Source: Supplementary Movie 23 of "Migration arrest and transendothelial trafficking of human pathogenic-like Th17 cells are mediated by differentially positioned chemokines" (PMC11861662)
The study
The authors sort CD4+ T cell subgroups from the blood of healthy donors by their surface chemokine receptors CCR6 and CCR2, perfuse them over cultured human endothelial cells in flow chambers, and test what individual chemokine receptors do by blocking them.

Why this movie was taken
It is the drug-treated example for one subgroup, CCR6+(high)CCR2+ T cells, given the CXCR3 antagonist AMG 487 (10 µM, 30 min before and throughout the assay). The monolayer is primary umbilical vein endothelial cells (HUVECs) activated with TNF-α plus IFN-γ. Single panel, grey transmitted light (DIC, 20x objective), no fluorescent marker. T cells enter under a shear stress of 0.75 dyne/cm² for 4 min, then 3 dyne/cm² for 16 min. The flow direction is not stated. The printed clock runs from 0:00:00 to 0:20:06; the file has 99 frames, so about 12 s apart if evenly spaced. Scale bar 50 µm.

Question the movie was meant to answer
With CXCR3 blocked, how do these T cells behave when they meet the activated endothelial layer under flow?

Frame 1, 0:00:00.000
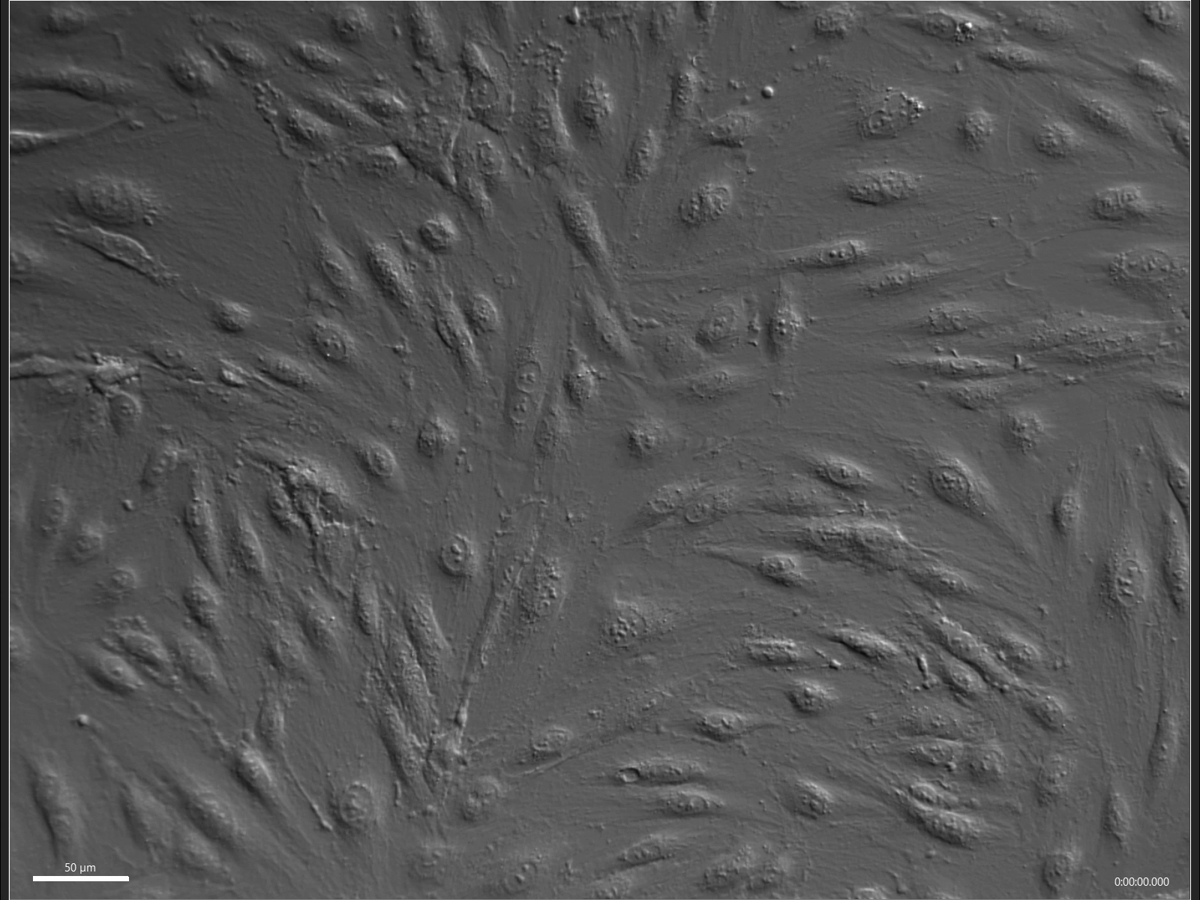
The endothelium is waiting for T cells: a near-continuous HUVEC monolayer covers the field, with flattened cell bodies, raised nuclei and nucleoli visible by DIC. Many cells are spindle-shaped and lie in locally aligned swirls with no single shared axis. In other work, TNF-α plus IFN-γ elongates HUVECs like this, and the patchwork suggests growth without prolonged one-way flow.

In such activated endothelium, TNF-α induces E-selectin, VCAM-1 and ICAM-1, while IFN-γ acts with it to drive the CXCR3 ligands CXCL9, CXCL10 and CXCL11. None of these is labelled here. Normally a T cell tethers and rolls on selectins or VCAM-1, then reads chemokines held on the endothelial surface. Gi signalling from its receptors switches the integrins LFA-1 and VLA-4 to high affinity, so it arrests, flattens, crawls and may squeeze under the endothelium.

AMG 487 removes the CXCR3 input, so the experiment asks which of these steps fail and which survive on other signals, such as CCR6 or CCR2. Low shear at first lets cells accumulate; the later fourfold rise tests how firmly they hold.

No T cell can be confidently identified yet. A few small, bright round bodies could be debris or the earliest arrivals, and only their later behaviour would tell. This frame is therefore the baseline.

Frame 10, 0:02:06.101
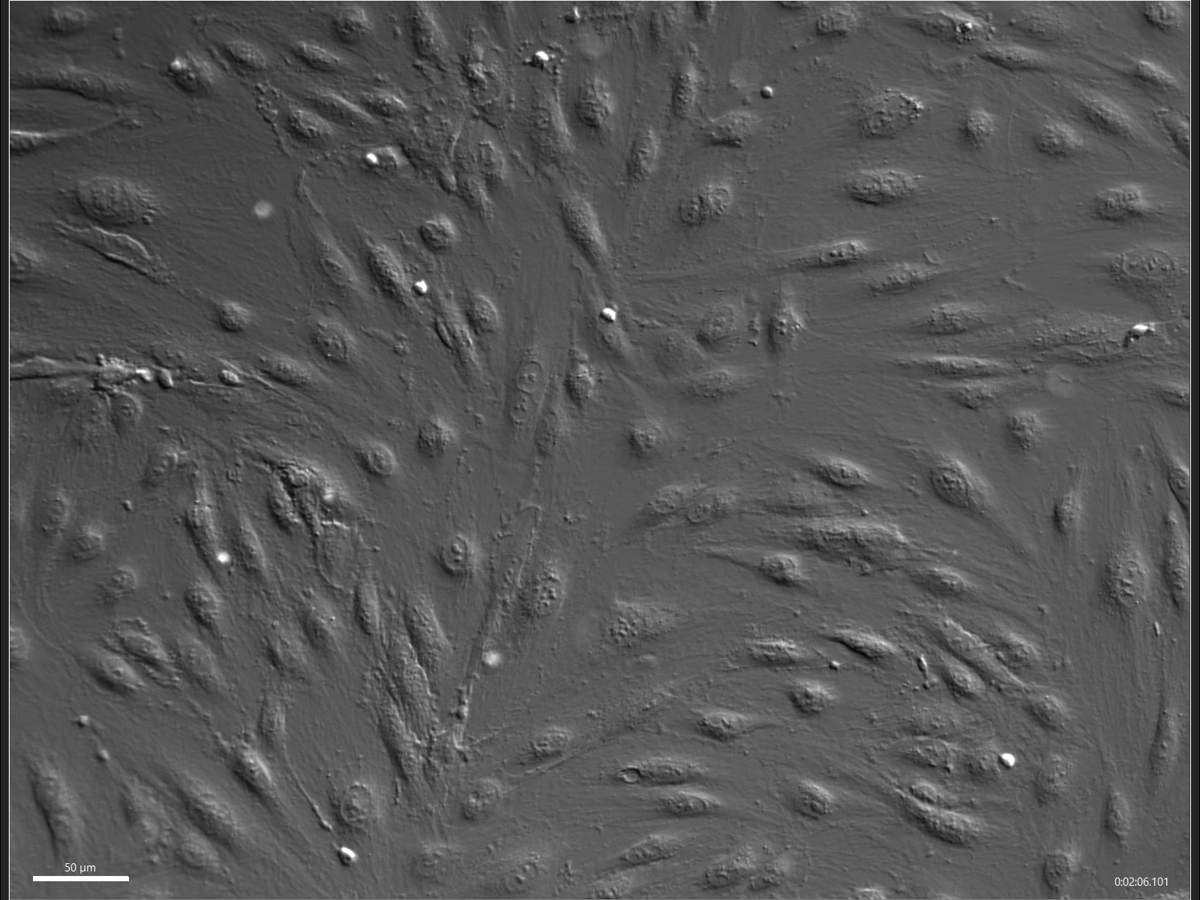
T cells have begun to arrive, and several arrest despite the CXCR3 block. The first bright round cell stops beside a ridge of overlapping endothelial cells by 0:28; others join across the monolayer, and by 1:24 at least five more hold at nearly fixed positions through 2:06. Arrest within a frame or two implies rapid integrin activation, probably through CCR6, CCR2 or another Gi-coupled receptor, although selectin or VLA-4–VCAM-1 bonds alone may hold some cells at low shear.

Other contacts fail: cells seen on the endothelium at one moment are gone or displaced 14 s later, which fits detachment or rolling, though identities cannot be matched securely. Soft-focus discs are cells still passing above.

Arrested cells are already changing. One stretches into a bright body with a dark extension, an early sign of polarisation. The first arrival apparently loses its brightness by 1:52, becoming a grey oval; it has probably flattened, and early entry beneath the endothelium is possible but unproven. One small round body present at the start has stayed put unchanged, so it is probably debris.

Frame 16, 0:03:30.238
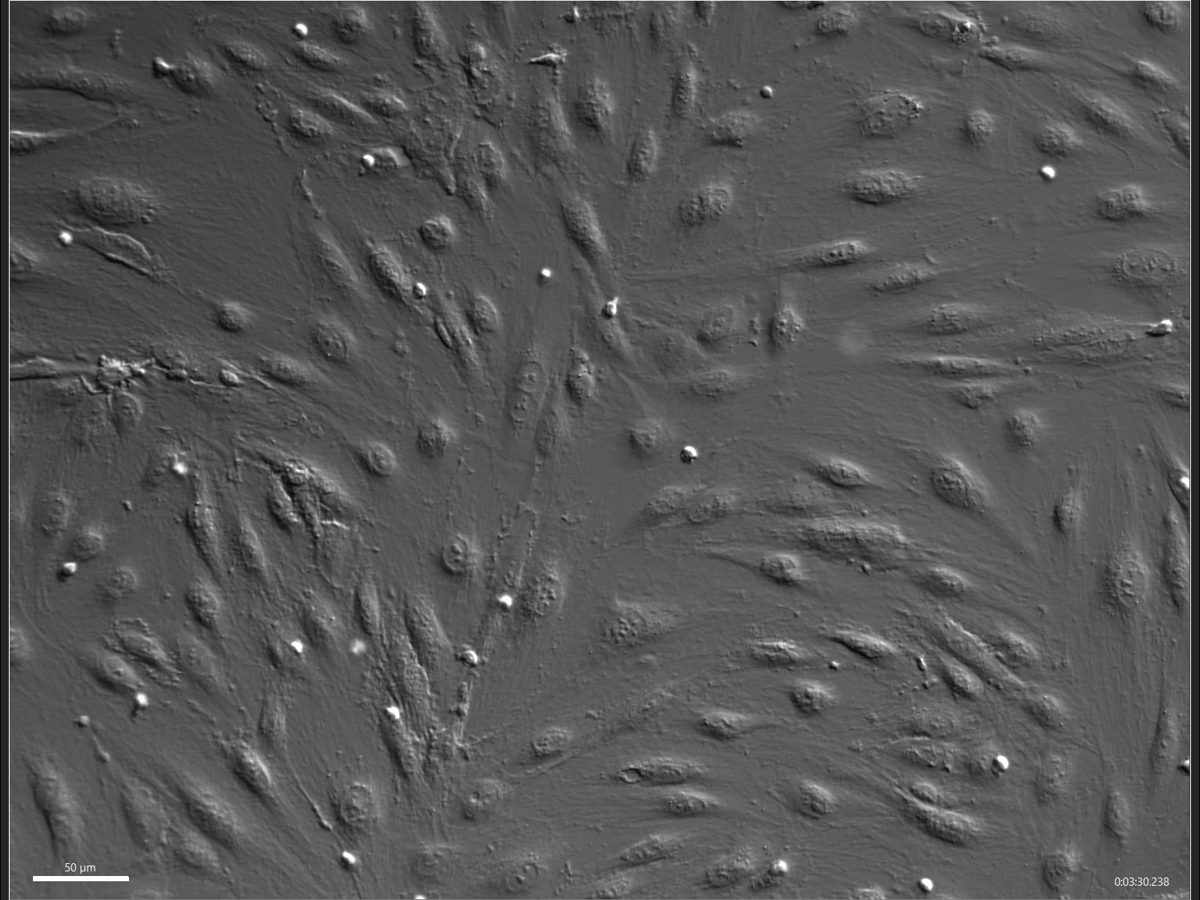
T cells keep accumulating on the endothelium: bright attached bodies roughly double to about twenty, still within the planned low-shear phase. CXCR3 blockade therefore leaves capture and arrest working, although without the untreated control the movie cannot show whether they are reduced. Several newcomers stop and hold for four or more frames. Others, seen on open endothelium in a single frame, have left their position 14 s later, so capture remains selective. Many of the latest arrivals are too recent to call stably arrested.

Some earlier arrivals have moved on to spreading and crawling. The cell near the top becomes a flattened, pointed wedge, and the previously stretched cell shifts about 10 µm, while one at the opposite side of the field moves the other way. Opposed displacements argue for active, actin-driven migration rather than drag, probably on LFA-1–ICAM-1 with guidance from remaining chemokine signals. Others stay round and almost fixed, so arrest does not promptly lead to polarisation in every cell. No cell clearly passes beneath the monolayer.

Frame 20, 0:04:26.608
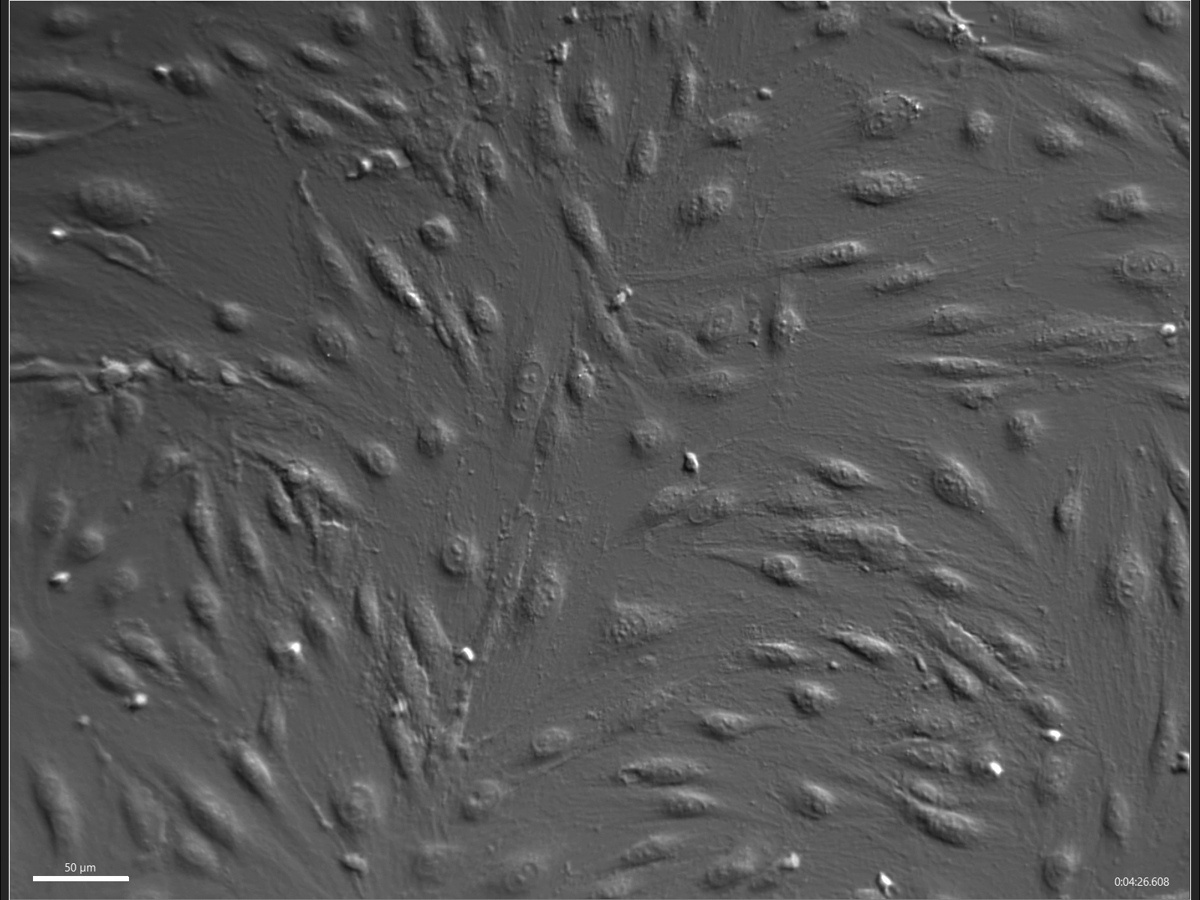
The attached T cells now face the step to 3 dyne/cm², due at about 4:00, and nearly all of them hold. Cells bound at 3:58 are still in place at 4:12 and 4:26, including one that landed only at about 3:58. Integrin bonds strong enough to resist a fourfold rise in drag therefore form without CXCR3, probably through CCR6, CCR2 or another Gi-coupled receptor.

The losses came earlier: at least five cells present at 3:30, some seemingly newly bound, are gone by 3:44, still at low shear. This selection probably removed weakly tethered cells, so part of the doubling I reported at 3:30 was transient contact. No newcomer is evident after the step, as expected if fast flow limits capture.

Survivors are polarising. One rounded cell flattens against an endothelial cell by 3:58, another near the upper edge extends thin processes, and several shift 5–10 µm in differing directions, which favours crawling over drag. One beside an elongated HUVEC fades around the step; slight defocus leaves flattening, entry or detachment open.

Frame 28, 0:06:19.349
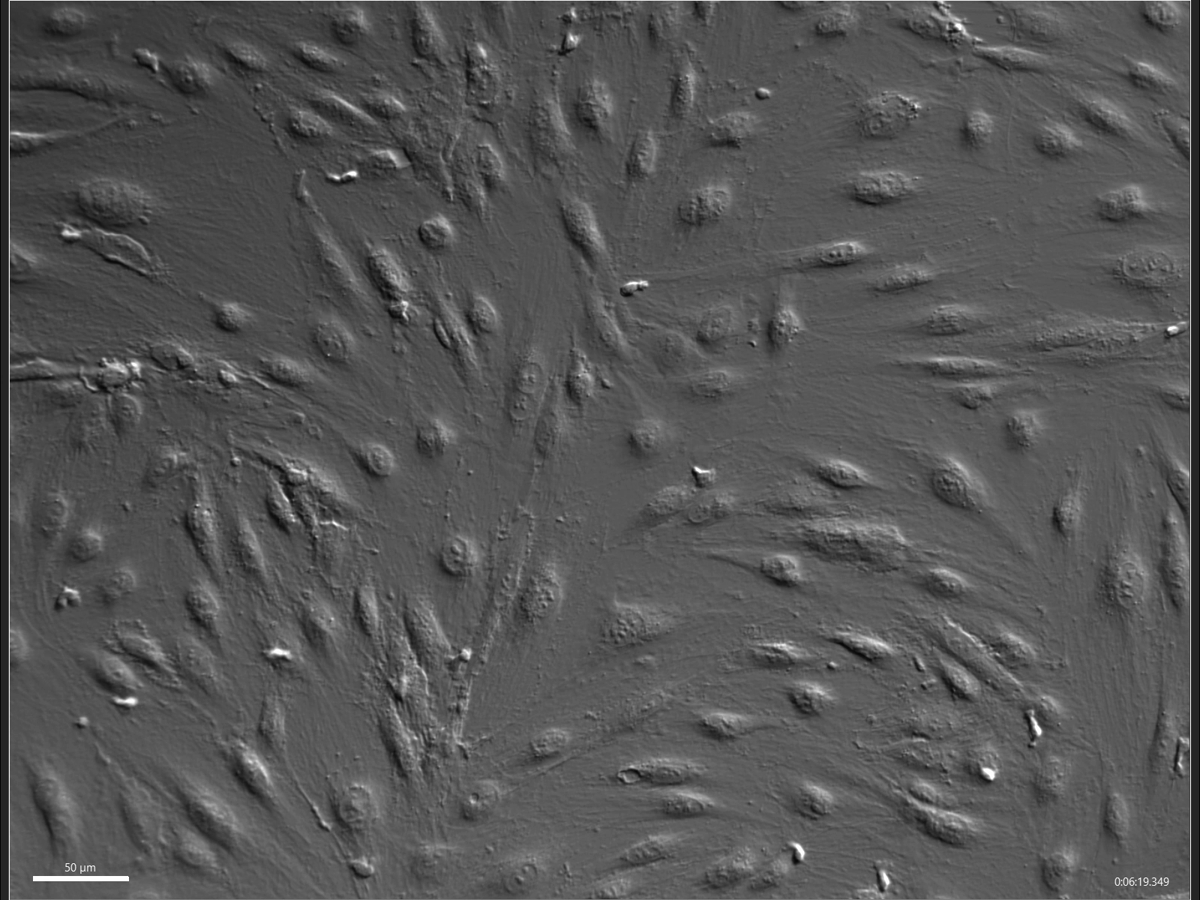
The arrested T cells are turning into polarised crawlers while holding against the higher shear. Nearly all of the roughly 17 attached cells I can follow from 4:26 are still bound at 6:19, with no clear newcomers. Compact bright bodies have become wedges, crescents or elongated cells; one near the edge of the swirled HUVECs starts lengthening around 5:37 and is drawn out by 6:05.

Many cells move about 8–12 µm, or roughly 4–6 µm/min, but in different directions, so actin-driven crawling explains this better than drag. Integrin adhesion and polarity therefore persist without CXCR3, presumably sustained by other Gi-coupled receptors and LFA-1–ICAM-1 turnover. A flatter body should also experience less drag. A few cells barely move, including one that stays compact.

The cell that seemed to fade around the step is bright again at about 5:08, so that fading was not detachment. It then dims into the elongated HUVEC by 6:05; flattening, entry beneath the endothelium or late loss all remain possible.

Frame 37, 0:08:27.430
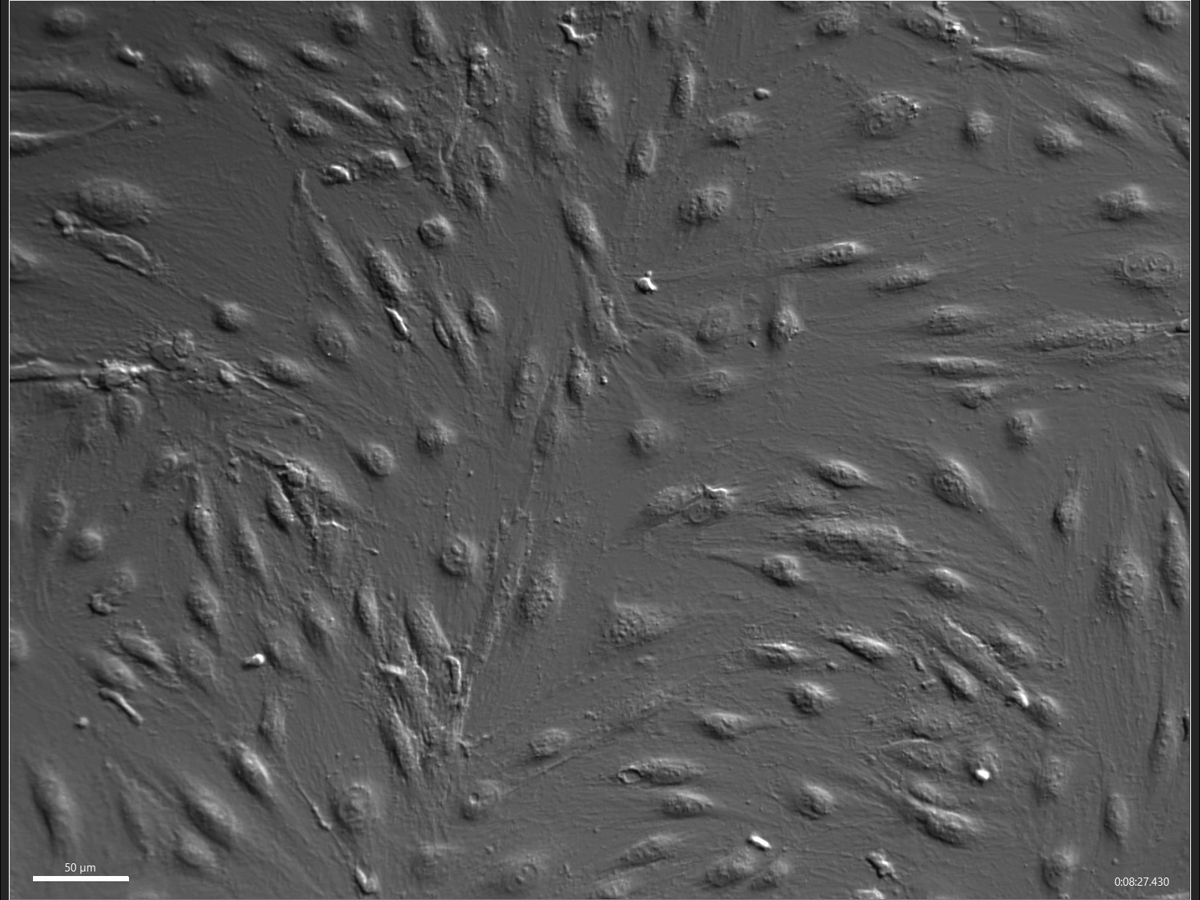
The T cells that survived the shear step are now mainly crawling and spreading, and some may be starting to cross the endothelium. Nearly all the cells I can follow stay attached, with no clear newcomers, so adhesion at 3 dyne/cm² persists without CXCR3. The cell that dimmed into the elongated HUVEC at 6:05 was not lost: it brightens again from about 6:33 and crawls out as a compact bright body.

The fastest, low in the field, glides 20–25 µm in two minutes, roughly 10–12 µm/min. Another moves a similar distance along an elongated HUVEC, while others go different ways, favouring actin-driven crawling with LFA-1–ICAM-1 turnover over drag. One bright cell near that one stays compact and almost fixed, so responses remain uneven.

Three cells change more suggestively. One crawls onto a HUVEC nucleus and spreads, leaving a bright rim and a grey outline. Another, beside a nucleus near the monolayer's left margin, keeps its bright relief until 7:58 but is a flat grey outline by 8:27. A third, against the large upper-left nucleus, is bright until about 7:44, then pushes out a grey lobe and has lost most of its brightness by 8:27. Loss of relief suggests a lower body, either tightly spread on top or partly beneath the endothelium; DIC cannot yet separate these.

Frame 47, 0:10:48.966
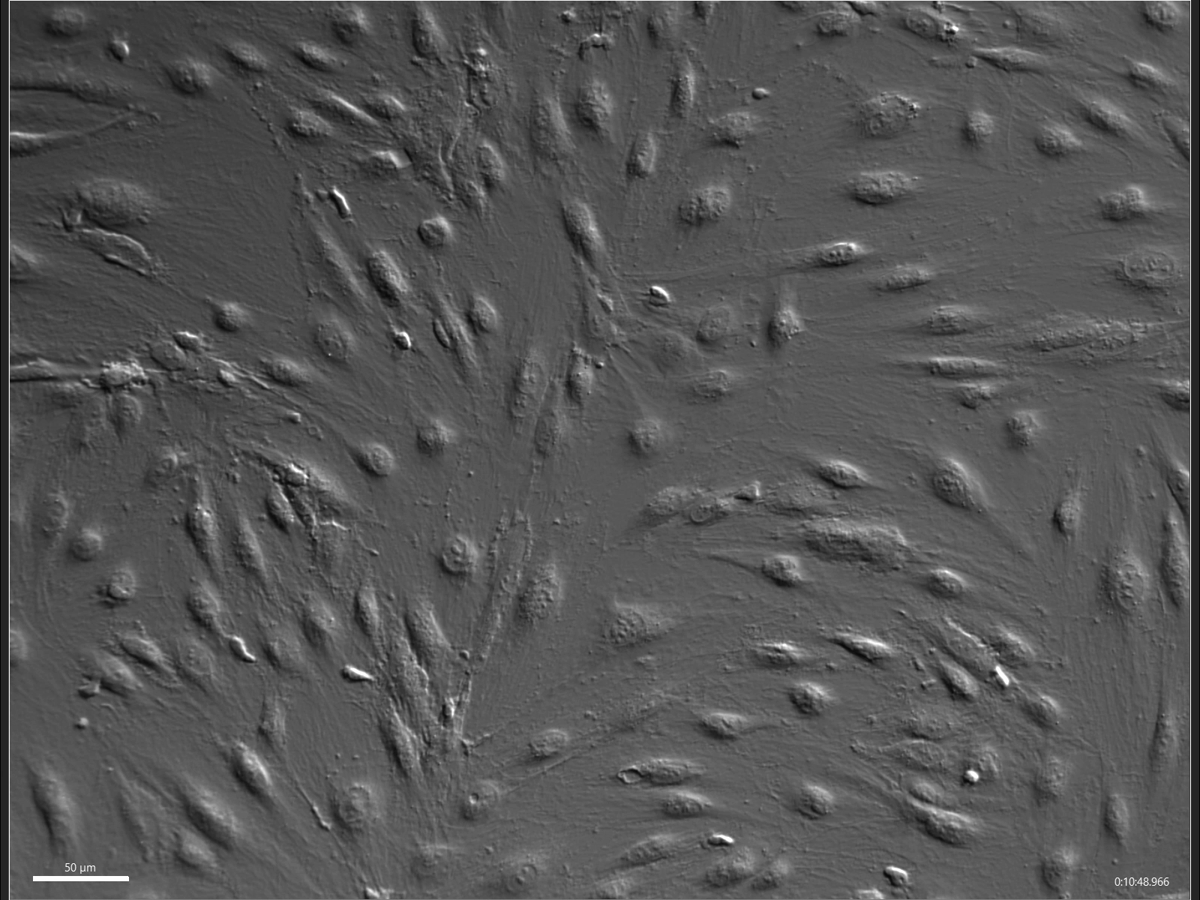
The T cells are still mostly crawling over the endothelium, with one stronger hint of crossing. Most of the cells I can follow stay bound, so CXCR3 blockade does not abolish sustained adhesion or motility at 3 dyne/cm². Three cells near the field's edges disappear between about 9:24 and 10:35, but each crawls out of view rather than detaching. The fast cell low in the field advances about another 20 µm, and directions still differ. A compact cell among the lower-left HUVECs bends from about 9:38 and becomes sinuous by 10:48, probably through actin-driven protrusion with myosin-driven rear retraction. The lower-right round cell moves only about 6 µm.

The hint comes from the cell against the large upper-left nucleus: its brightness is gone by 9:10 and it stays a dull outline pressed to that nucleus, as expected if it is slipping beneath the endothelium, though tight spreading could look similar. A long cell beside the lower-left HUVEC nuclei also shortens, dulls from about 9:52 and lodges against one of them.

Other cases caution against relief alone. The cell spread over a HUVEC nucleus moves off it with a bright edge, and a grey disc by the left ridge brightens. The left-margin cell stays dull and now overlaps the adjacent nucleus; partial entry remains possible.

